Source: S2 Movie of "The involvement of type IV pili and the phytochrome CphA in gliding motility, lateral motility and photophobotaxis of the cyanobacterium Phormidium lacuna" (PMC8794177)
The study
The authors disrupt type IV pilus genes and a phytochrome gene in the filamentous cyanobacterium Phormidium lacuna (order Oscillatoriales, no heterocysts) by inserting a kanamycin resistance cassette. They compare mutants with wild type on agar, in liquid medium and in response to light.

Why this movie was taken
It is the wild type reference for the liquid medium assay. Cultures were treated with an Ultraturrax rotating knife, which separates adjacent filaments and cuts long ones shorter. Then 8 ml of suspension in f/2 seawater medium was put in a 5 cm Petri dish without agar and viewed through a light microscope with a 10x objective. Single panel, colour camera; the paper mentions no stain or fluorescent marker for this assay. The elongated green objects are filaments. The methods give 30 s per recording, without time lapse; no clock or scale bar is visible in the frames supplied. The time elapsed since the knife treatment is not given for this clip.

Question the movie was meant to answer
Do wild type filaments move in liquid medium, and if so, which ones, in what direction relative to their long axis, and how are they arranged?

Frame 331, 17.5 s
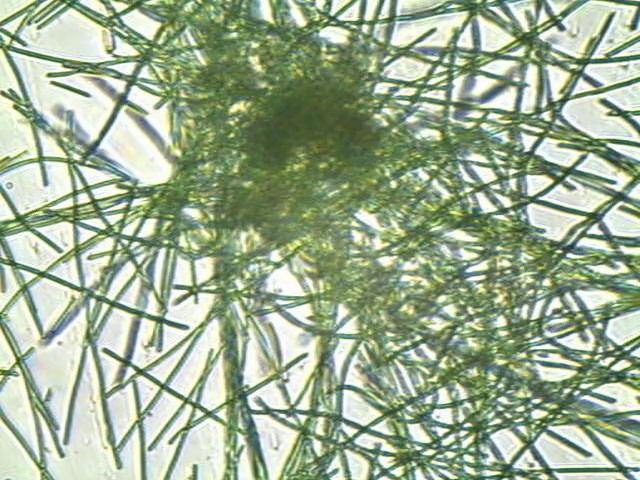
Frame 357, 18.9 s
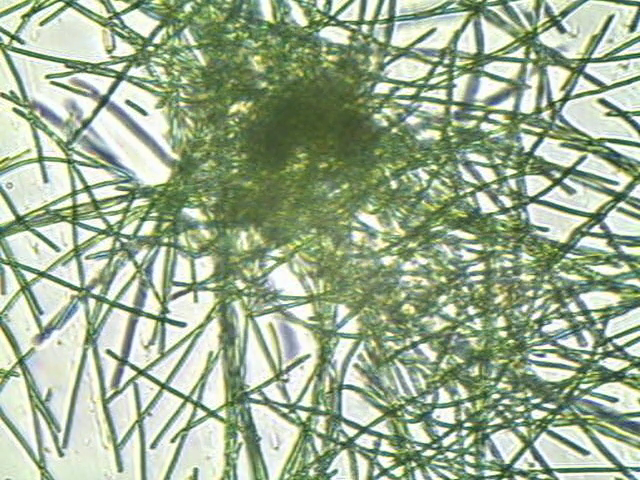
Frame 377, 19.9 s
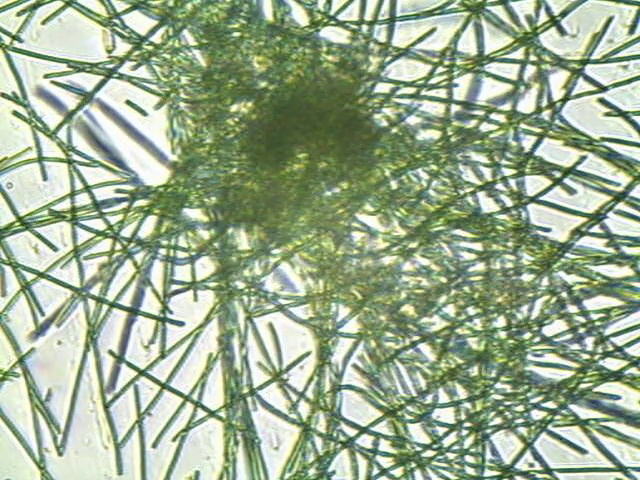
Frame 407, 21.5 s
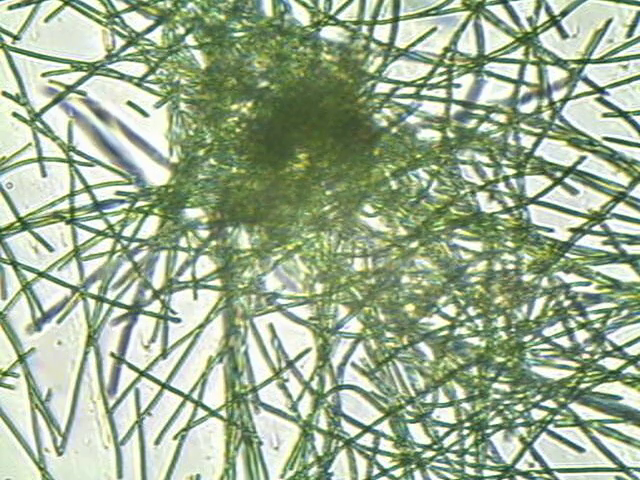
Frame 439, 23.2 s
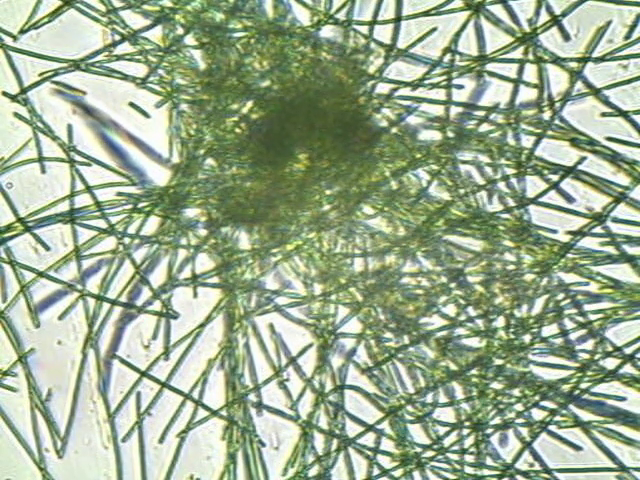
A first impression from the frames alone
One sudden release appears to shift distant arms at the same moment, so the aggregate may transmit tension. Seen: at about 21.3 s a lower-left arm jumps by more than a width within roughly 0.1 s, short oblique pieces become visible beside it, and arms beside the core shift at the same time while the core stays put. Inference: arms separated in view share a hidden load-bearing path through the mesh, so the aggregate may act as a prestressed network in which slow gliding stores strain. A brief jolt to the dish or liquid is an alternative, although most in-focus filaments do not jump.

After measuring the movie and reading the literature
A bent filament snaps, and nearby arms shift
In one event in one movie of a clump of thread-like cyanobacteria, a bowed filament springs free within about a twentieth of a second; a nearby arm swings back as far as it had crept, arms higher on the same side shift slightly over the next frames, and the core and far side stay still.

The jump is real: one event, in one wild type movie. It happens at frames 403 to 404, not at the larger change at 400 to 401, which covers nearly the whole picture and has a twin exactly 200 frames earlier, like a video keyframe.

A connected patch on the left flank then changes more strongly than at any other time. The lower-left arm swings back about 11 pixels in five frames. An upper-left arm shifts nearly 3 pixels, mostly one to two frames later. The core, a floor speck and a right-hand raised arm stay within 0.2 pixel, and an in-focus filament beside the arm within 0.3. A knock to the dish is ruled out.

The first reader missed the likely source. From frame 377 a filament is bowed across the left flank; in the jump frame the bow disappears and a short oblique piece is there instead. The arm's travel speeds up after the bow forms, reaches 10.8 pixels by 403 and is undone on release. I infer a caught filament let go.

Several results weaken the loading story. The arm was creeping the same way before the bow, and crept back afterwards with no bow identified. It may therefore move by itself, and might even have freed the filament. Of two bowed-filament snaps identified in this movie, only one was followed by arm recoil; at 178 to 179 the same arm shifted less than 0.1 pixel at once and about 0.8 pixel over three frames. That single comparison speaks against liquid flow but cannot exclude it.

Coupling is local at most. Left-flank jumps coincide with upper-left jumps above time-shifted controls, and less securely with the bundle (p=0.052 or 0.01 by threshold), but not with the right side. The upper-left arm was already creeping in the direction of its step, so it shows no recoil of its own.

In 1 of 5 other movies opened, chwA, a raised arm, a bundle and a connector jump together, with no bow identified. The pilN and pilT movies show no such event, though their imaging differs.

The source paper reports lateral movement, shows with a needle that matrix drags filaments, and proposes force through that network; Fig 3 compares frames 10 s apart, so jumps are invisible there. What is left is one timed sequence of bowing, release and local recoil: a new case of a known kind. Cause, load path and motor are untested. Transmission of tension through the whole aggregate is not supported.

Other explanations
1. Jolt of dish, stage or camera: <2%. Global shift <=0.06 px; specks, core and right side still.

2. Compression artefact: <2% for 403-408; it does account for 400->401.

3. Liquid pushed by the snap moves the raised arms: about 30% for the upper-left shift. For: raised arms are less fixed than floor filaments; the isolated piece moved slightly; the delay of 1-2 frames does not separate this from contact. Against: at 178->179 a bowed filament sweeps past the same blurred arm, which moves <0.1 px in that frame, about 0.4 px in the next and about 0.8 px by 181, with prior drift about 0.1 px per frame. One comparison, depths unknown, so liquid is not excluded.

4. Prestressed network across the whole aggregate (first reader): about 5%; no response in the core or right side.

5. Arm and filament release independently, or the arm's own motility frees the filament (reverse causation): about 15%. The arm crept without a visible bow, before and after.

6. Coincidence for the upper-left arms: about 10%. The regions tested are separated by one row of tiles, but long filaments can cross both.

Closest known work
Nearest, opened: PMC8794177, the source itself. Same: lateral movement, force transfer through matrix (needle) and a proposed network. Left as new: one timed sequence of bowing, release and arm recoil, with its spatial extent.

PMC12286601 (opened, passages): buckling and plectonemes in gliding Fluctiforma; single filaments; no remote recoil in the passages read.

PMC11499643 (opened, passages): entangled aggregates of gliding cyanobacteria at light edges; no snap events in the passages read.

PMC4561352 (opened, passages): Oscillatoria re-aggregation and group-coordinated motion over minutes; no jumps in the passages read.

Abstract only, not opened: PMC11178357 (self-buckling used to measure gliding forces), PMC9326267 (bending stiffness of Oscillatoriales), PMC10523214 (entangled worm blobs, an analogy).

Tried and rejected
Whole-field frame difference as jump detector (dominated by the keyframe and by the first 60 frames). Optical flow agreed in direction but is unreliable on overlapping filaments; not used for numbers. Tracking of arm B at y=165 jumped between objects; discarded. At y=150 arm B moved slightly left (-0.4 to -1.2 px) while its template moved right: these disagree, so arm B is not relied on. Template tracking of the in-focus crossing filament drifted up to 0.7 px by 408 with match falling to 0.81, contaminated by the arm behind it. The 376->377 tile map in a check was printed one frame late; corrected in a check. The large event at 59-64 involves the lower bundle near the unsettled start; not counted. The upper-left tile signal at 404 is the second highest in the movie, but frames 60, 63, 97 and 125 are similar, so its size is not unique.

